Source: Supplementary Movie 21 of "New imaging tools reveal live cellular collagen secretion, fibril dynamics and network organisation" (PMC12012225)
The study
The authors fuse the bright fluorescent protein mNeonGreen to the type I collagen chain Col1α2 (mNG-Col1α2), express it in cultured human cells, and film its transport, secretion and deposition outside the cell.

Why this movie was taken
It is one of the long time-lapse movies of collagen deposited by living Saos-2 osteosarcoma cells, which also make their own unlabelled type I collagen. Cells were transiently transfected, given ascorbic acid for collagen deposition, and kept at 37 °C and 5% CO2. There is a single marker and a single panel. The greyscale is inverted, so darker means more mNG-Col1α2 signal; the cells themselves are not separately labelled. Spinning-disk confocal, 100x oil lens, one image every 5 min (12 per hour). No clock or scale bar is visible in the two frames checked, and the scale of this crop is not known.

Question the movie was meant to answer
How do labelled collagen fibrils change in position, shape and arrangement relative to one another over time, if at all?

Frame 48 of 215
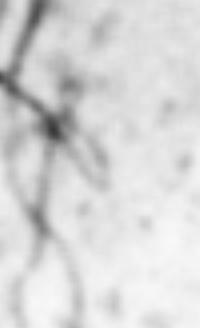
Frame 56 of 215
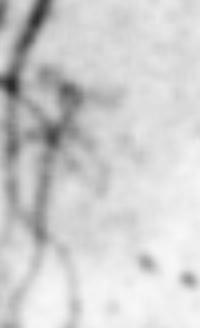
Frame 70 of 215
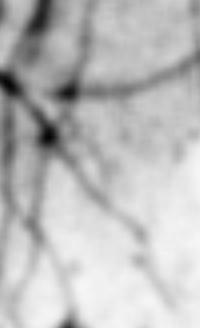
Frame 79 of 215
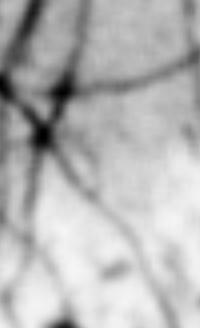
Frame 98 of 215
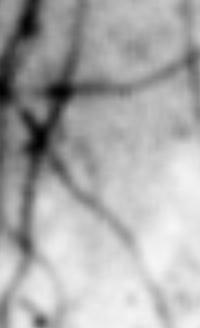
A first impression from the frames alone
Much of the bundle 'growth' reverses when the haze clears, so a collagen-loaded cell process may have run along the fibrils. Seen: from about frame 48 to 117 the bundle, node and left leg thicken as haze rises around them. At 79-87 the thickening travels down the left leg with a blunt front. At 122-124 haze, knot and bundle thickness fall together within about 10 min, while thin strands on the same paths stay clear. Inference: added matrix should not vanish this fast. The blunt front may have been a collagen-containing cell protrusion or sheath advancing along an existing fibril and later withdrawing. This gives the thickening fronts another reading than fibril growth and would be cell-fibril contact guidance caught through the collagen label alone. Out-of-focus cell light summing with the fibrils, or a focus shift, is the main alternative.

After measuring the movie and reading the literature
Collagen thickening mostly stays when haze clears
In one movie a collagen strand seems to shrink within ten minutes when a surrounding glow clears, but after the glow is subtracted it keeps about four fifths of the signal it had gained, so most of that gain looks like real, lasting collagen, while a corner bundle and two knots do fade.

The tests that would decide between a cell process and matrix (membrane label, z-stack, non-permeant antibody) cannot be run on this movie. What follows concerns one haze clearing and one thickened leg.

The first reader saw bundles, node and left leg thicken under haze, then shrink as it cleared. The timing is right: median signal falls from 86 to 19 between frames 121 and 124, and raw darkness of the leg roughly halves.

Most of the leg's gain nevertheless stays. With local haze subtracted, leg signal was 418 before the front, 744 after it, 843 late under haze and 773 after clearing. That is 83% of the gain kept, and no less than just after the front passed. The gain is uneven: the lower leg keeps 96%, the middle 63%. Strand width never changed measurably and is limited by blur.

Haze does leak into the measure. Small late rises in two thin strands vanish completely on clearing. Part of the leg's late rise may be the same effect.

The front at frames 75-87 passed while haze beside the lower leg was flat, though haze rose elsewhere. Its mean speed was 0.14 micrometres per minute, against 0.15 for one thin tip in the same field and 0.10, SD 0.045, in the paper. It moved in jumps, one about 3 micrometres in five minutes; the paper's growth curve also has pauses and steps. Fibril growth along an older fibril, as in Fig. 7, is the best reading; a process that remained in place is not excluded.

Movie 14 shows the clearing at the same frames. Its three measured strands keep 0.97 to 1.11. It is probably the same recording, with a milder haze change, so it is a control within one event, not a repeat.

Some loss is real. The top of the upper-left bundle loses about three quarters of its integrated signal, though its lower rows do not reverse; the outgoing knot and left-edge node drop, while the crossing node does not. A departing cell, refocusing, or movement out of plane could each cause this.

Fig. 9D shows this field, identifying Supplementary Movie 20, but stops near frame 42. Related work shows intracellular collagen pools near basal fibrils and fibrils moved by cells.

Verdict: the collapse is mainly haze removal; the leg's growth is probably genuine and of a kind already described; the withdrawing-process reading is not supported for the leg.

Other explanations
1. Collagen-loaded cell process running down the leg and withdrawing. For: blunt, jumpy front; middle leg loses 37% of its gain; corner bundle fades with haze. Against: lower leg keeps 96%, whole leg 83% of its gain past frame 124, meeting the reader's own refuter; no widening. A process that stayed in place cannot be excluded with one label. About 10% for the leg.
2. Haze alone, no leg growth. For: thin-strand late rises reverse fully, so haze leaks into this measure. Against: the leg step came with flat local haze and survives clearing. About 5%.
3. Focus shift or specimen movement at 122-124. For: loops lost, strands straightened, outgoing strand fading at its upper end by 128, small dips in most strands. Against as sole cause: strands stay sharp at 124-130, Movie 14 strands keep intensity. About 10% as main cause, about 50% as a contributor to the dips and knot loss.
4. Gain, exposure or display change. Against: the main background falls about fourfold while leg signal falls about a tenth. About 3%.
5. Proteolysis or bleaching. Against: two-frame timing, strands kept. About 2%.

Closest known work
PMC12012225 (source; opened), the nearest: growth along existing fibrils, speed, dark nodes. What is left as new: only a haze-subtracted check of one leg in frames 48-135 and the local knot and bundle loss, both unexplained by the paper; no new phenomenon.
PMC12595305 (opened, passages): Dendra2-Col1a2 fibroblasts; large intracellular pool, fibrils on the basal surface near but distinct from the ER signal. Fits haze above real fibrils; no haze-clearing test in the passages read.
PMC6759523 (opened, passages): GFP-collagen in bone cells; cell forces move fibrils. Larger scale; no single-fibril front in the passages read.
PMC5662575 (opening of abstract only): single protrusions guided by fibres.
PMC4684142 (opening of abstract only): fibrils held in and released from fibripositors.

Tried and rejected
No repeated frames; saturation at most 0.5% of pixels but concentrated at nodes. Six strands tracked for 96 frames, seven segments for 36. Positive control: a haze-subtracted measure finds the corner-bundle loss, and strand tracking finds fibrils vanishing at 134-135. Width rejected: blur-limited. The leg knot (35,140) was not scored as loss or gain: clipped at 246-255 before clearing (67-101, then 87-93). Haze changes in the two crops correlate only weakly frame to frame (0.29, against 0.09 at lag five), so 'one recording' rests on the shared events and could be wrong. My first version said the leg keeps '75-96% of its added signal'; that was total signal, now replaced by the direct test of added signal. Searches gave no closer case.

